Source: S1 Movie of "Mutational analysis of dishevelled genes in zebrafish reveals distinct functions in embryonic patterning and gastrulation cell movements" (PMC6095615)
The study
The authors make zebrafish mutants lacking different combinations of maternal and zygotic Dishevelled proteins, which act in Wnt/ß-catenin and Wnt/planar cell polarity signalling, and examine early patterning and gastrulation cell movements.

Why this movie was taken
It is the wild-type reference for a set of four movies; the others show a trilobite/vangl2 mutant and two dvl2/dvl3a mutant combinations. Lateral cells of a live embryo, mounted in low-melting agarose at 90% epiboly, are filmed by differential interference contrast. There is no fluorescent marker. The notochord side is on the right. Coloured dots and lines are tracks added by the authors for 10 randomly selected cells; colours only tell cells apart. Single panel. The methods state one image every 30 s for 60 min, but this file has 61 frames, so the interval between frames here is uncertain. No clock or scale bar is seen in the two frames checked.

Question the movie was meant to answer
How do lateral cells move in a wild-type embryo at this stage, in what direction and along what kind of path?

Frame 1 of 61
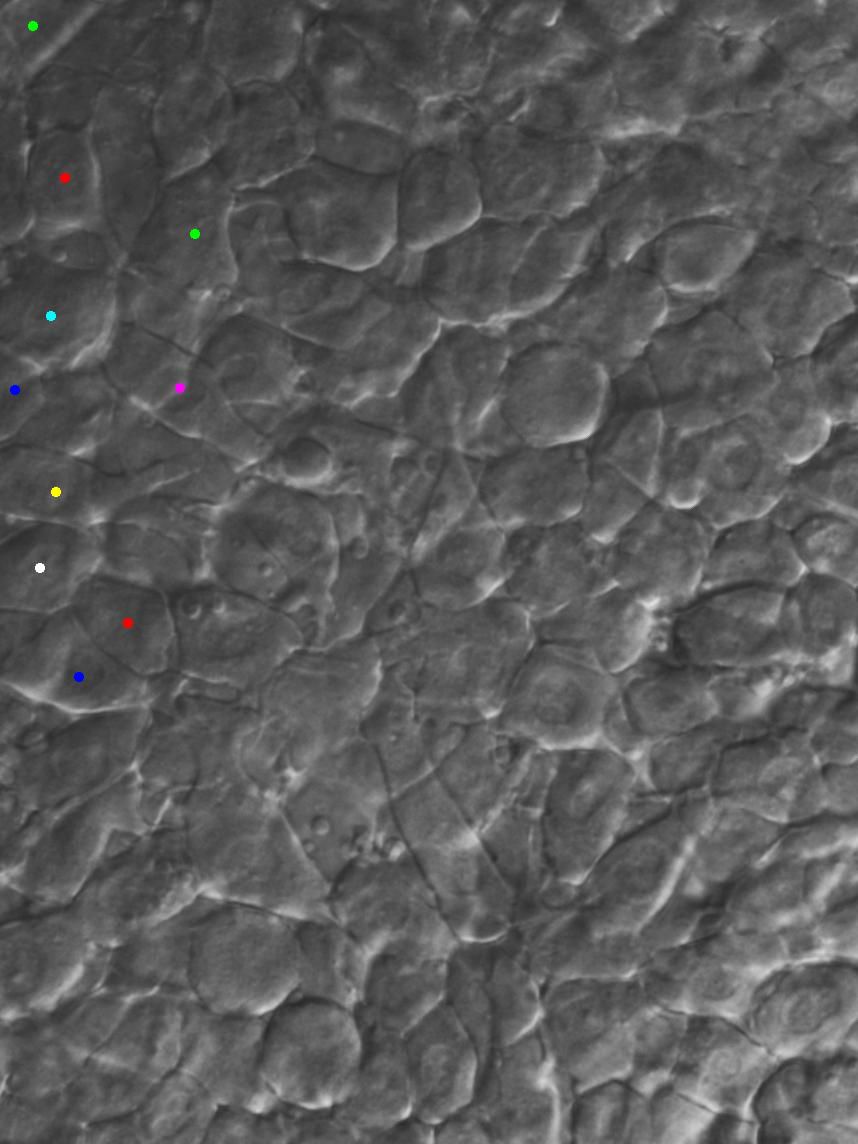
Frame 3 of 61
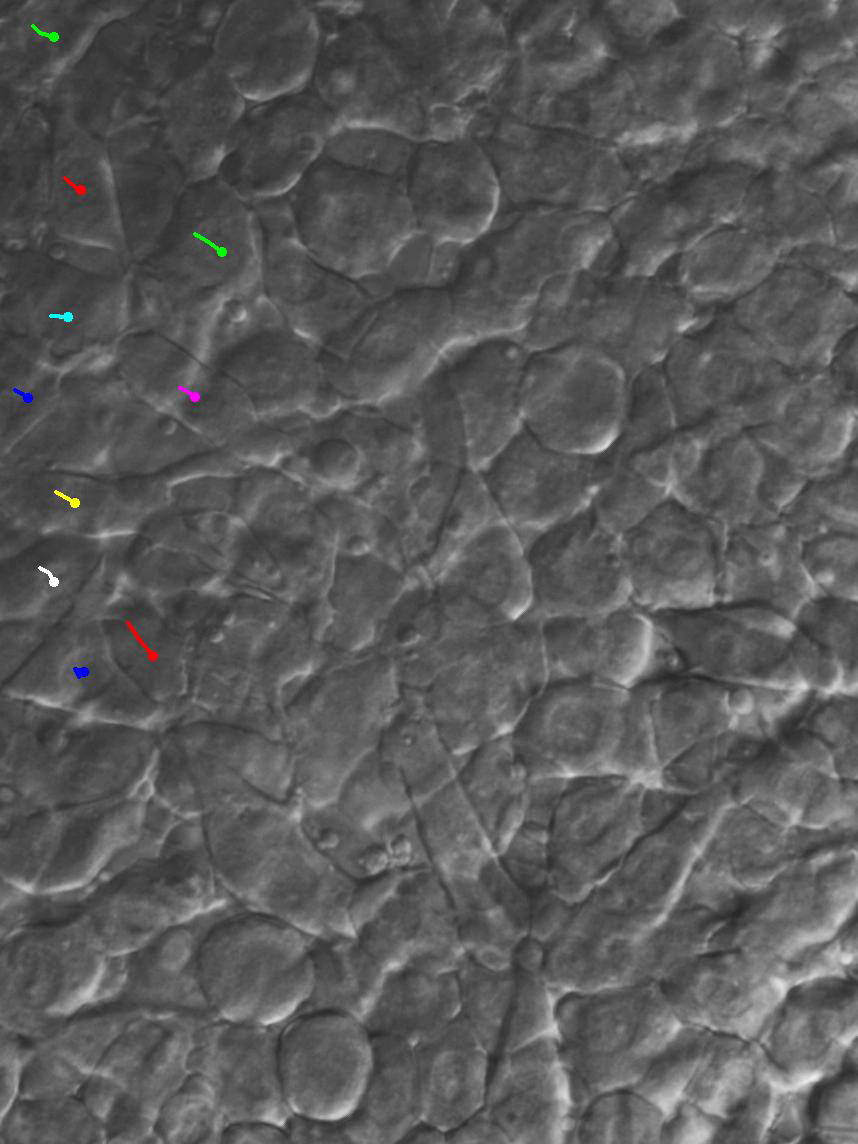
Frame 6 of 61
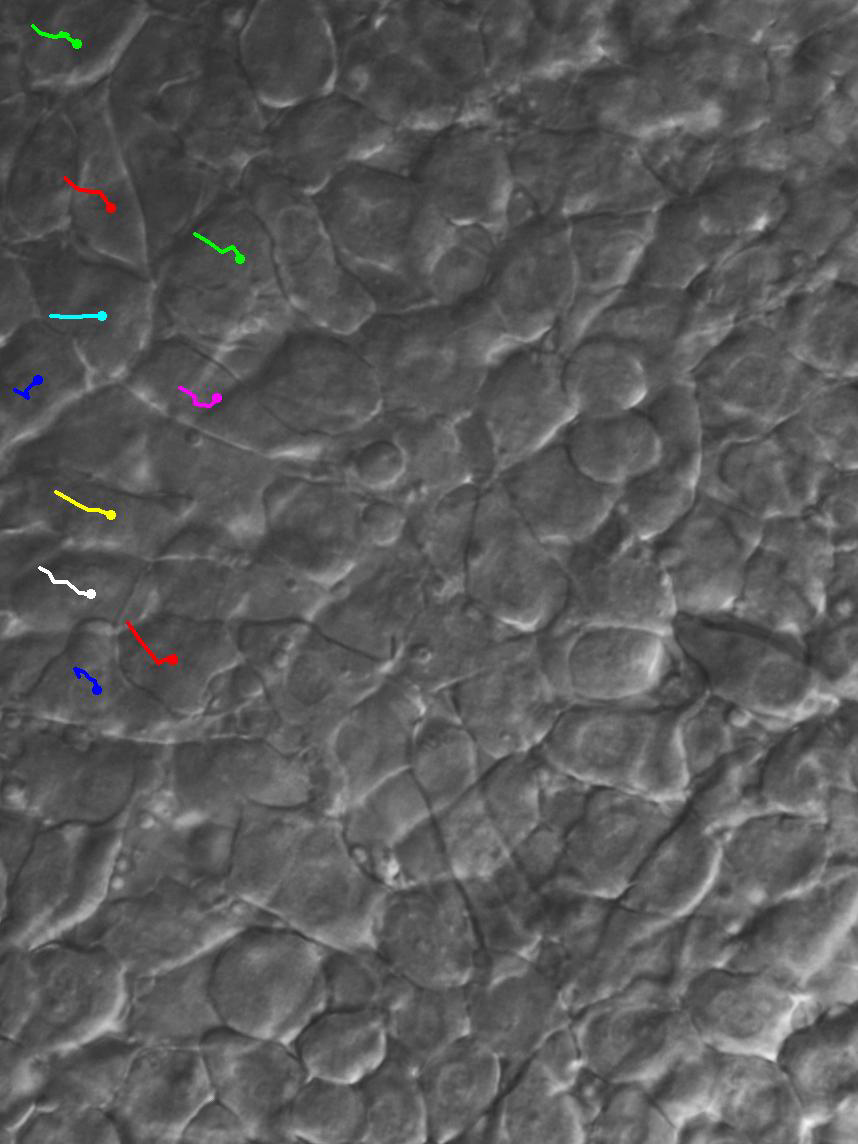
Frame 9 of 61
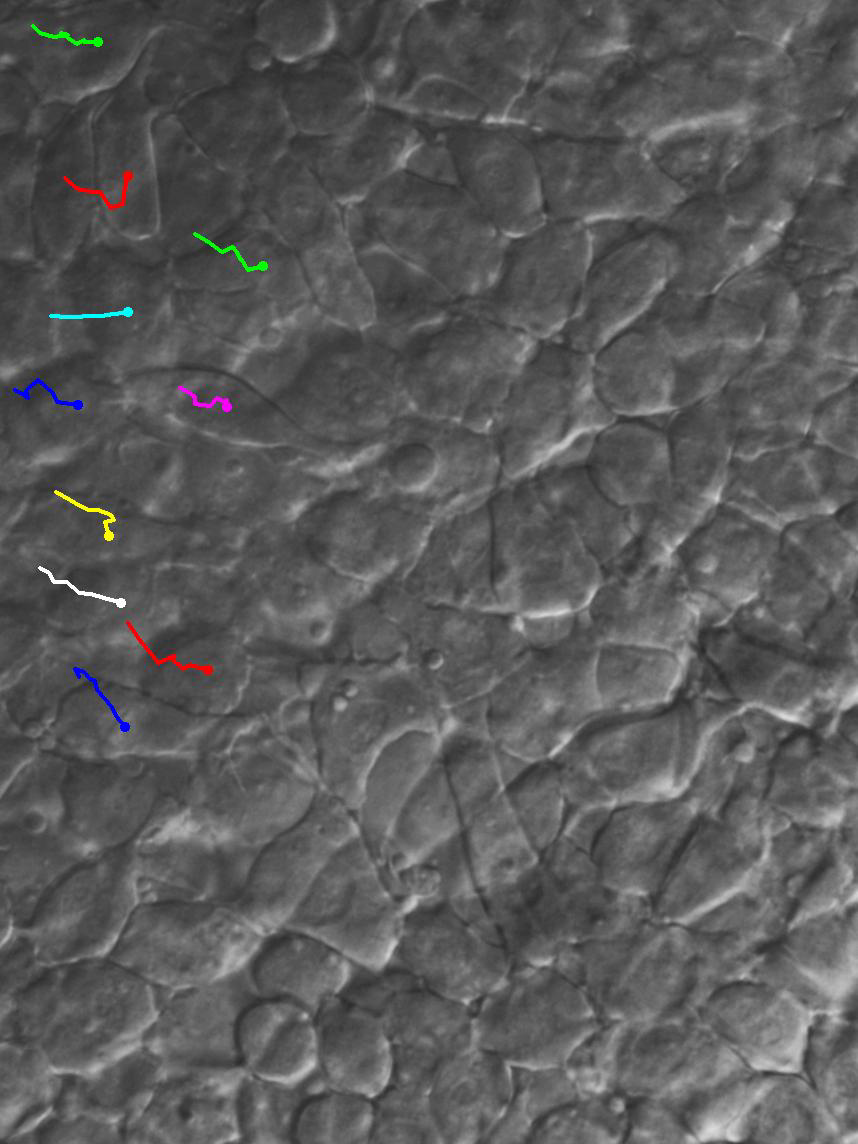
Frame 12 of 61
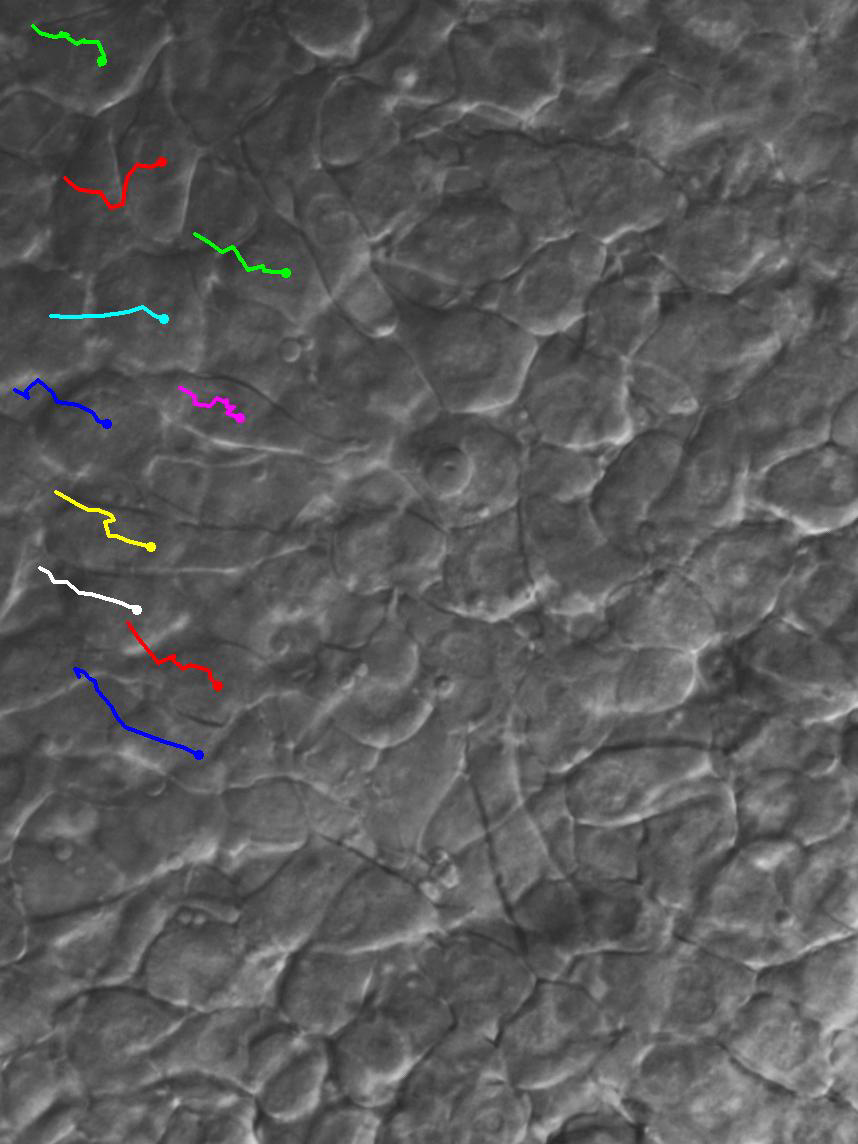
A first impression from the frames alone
The tissue sheet lengthens along the axis while narrowing mediolaterally during its dorsal travel. The notes' tissue measurement gives about a quarter axial lengthening and a smaller mediolateral narrowing over the movie, and the tracks fan along the axis independently. Convergence is usually read from single-cell paths; here much of the displacement is shared, so deformation separates shape change from bulk travel better than path direction does. In the companion mutants, the notes report weaker lengthening and no consistent narrowing. One embryo per genotype, an assumed equal interval and scale, and shifting focus make the comparison tentative.

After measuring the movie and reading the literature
Flank tissue lengthens but does not uniformly narrow
In the one normal zebrafish embryo filmed, side tissue lengthened head-to-tail by about 28% as it moved toward the back, but the patch as a whole did not narrow: only the half nearest the notochord was squeezed, while the outer half widened.

Limits first. There is one wild-type embryo and one per mutant, one focal plane and no layer marker. A second wild type, layer separation and the epiboly share could not be tested. And one half of the claim, narrowing of the whole sheet, came out against the first reader.

I measured motion of the image texture with the authors' lines masked and fitted a uniform deformation per interval. Imposed strains are recovered, and a zero-strain control reads near zero in both halves of the field.

Lengthening is real in this embryo. The tissue stretches 1.28-fold head to tail, in 57 of 60 intervals and 6 of 6 tiles, under different settings. The authors' ten tracks agree: cells further posterior move further posteriorly (1.21, p=0.0014). Rolling of a curved embryo does not fit the velocity profile.

Narrowing is local. Whole-field width changes to 0.98, with narrowing in only 31 of 60 intervals; a moving material patch gives 0.94. The notochord-side half is squeezed to 0.80 (50 of 60 intervals) while the lateral half widens to 1.22, in all three thirds of the movie. Area rises 25% overall, but 53% laterally and only 3-4% medially. So the medial half looks like area-neutral convergence and extension, and the lateral half does not. That large lateral gain may partly reflect different cell layers coming into focus.

The mutants lengthen less: 1.13 in vangl2, 1.09 in Zdvl2;MZdvl3a, 0.99 in MZdvl2;MZdvl3a, where width grows 1.17-fold. Axial strain exceeds mediolateral in 59/60, 48/59, 37/60 and 10/52 intervals from wild type to the strongest mutant. Against this ranking, the authors' own tracks do not separate genotypes, mutant fields are patchy, and texture motion agrees poorly with tracks in the last movie.

My explanation, inferred and untested, is epiboly-like spreading plus convergence and extension that compresses tissue as it nears the paraxial region, at about 65%.

The source paper shows the tracks and plots path straightness and whole-embryo axis angle; I found no tissue deformation there. The biology is known: strain maps of whole embryos already show dorsal axial expansion with mediolateral compaction, opposite strain ventrally, and credit epiboly plus convergence-extension. What is left is a local split and a genotype comparison on single embryos: a correction to the title, not a new finding.

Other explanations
1. Area-preserving convergent extension of the whole field (the first reader's title). Against: ML 0.98, narrowing in only 31/60 intervals, area +25%. For: true of the notochord-side half alone. About 10% as an account of the whole field.
2. Curvature or rolling under the lens. Against: u does not fall at top and bottom as rigid rolling needs, and v runs from 0.04 to 2.06; field about 110 um wide from the Fig 9U bar, so edge foreshortening is about 1% for an embryo radius near 350 um (established knowledge). Under 5% for axial strain.
3. Focus sampling different layers across the field. For: shifting focus, no markers, 53% area gain in the lateral half. Against: steady in time; PIV-advected points follow the authors' cells (mean 497/107 against 533/105 px; r 0.51 in x, 0.86 in y). Note the modest x agreement. About 20% for the ML pattern, about 10% for axial strain.
4. Overlay, edge or fitting artefact. Against: zero-strain control flat in both halves, pattern kept without edge windows, other settings agree. Under 3%.
5. Stage, flank position or embryo variation explains the mutant differences. Not testable with n=1 per genotype; tracks do not separate genotypes. About 50%.

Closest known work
Nearest: PMC8481280 (opened), whole-embryo strain maps. Same: dorsal AP expansion with ML compaction from 8 to 10 hpf, opposite ML strain ventrally, inhomogeneous strain trace, variable magnitudes, attribution to epiboly plus convergence-extension. Differs: domains of 110 um radius, so coarser than this whole field; Wnt inhibitor C59 but no vangl2/dvl mutants in what was read. Left as new: only the local flank split and the strain comparison between genotypes, each on 1 embryo.
PMC5677176 (opened): similar 90% epiboly DIC tracking, WT net 24.75 um in 30 min, MZlurap1 irregular; no strain in the passages read.
PMC6917746 (opened): pan-embryo tracks split into epiboly and convergence; no PCP mutants in the passages read.
PMC5319674 (opened): PCP-driven convergence and extension by tissue and somite dimensions.
PMC7250581 (opened): Nodal and PCP in convergence and extension; no lateral-flank strain in the passages read.

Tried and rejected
Automatic dot tracking locked onto drawn lines; a check is discarded and endpoints were read by eye from the sheets. A check gave no output and was replaced by a check. Track-based ML strain rejected as uninformative (SE 0.30). Texture anisotropy showed little change in WT (0.80 to 0.77) and was not validated as a cell-shape measure. An earlier wording that area gain is simply shared by all genotypes was narrowed: it is true of the whole field in 4 of 4 movies but not of every tile (Zdvl2;MZdvl3a 4/6, MZdvl2;MZdvl3a 5/6), and the WT medial half is almost area-neutral. MZdvl2;MZdvl3a PIV agrees poorly with its tracks (r 0.10/0.33; mean y 132 against 50 px), so its strain is least reliable. No brightness jumps or frame-difference outliers in the main movie.

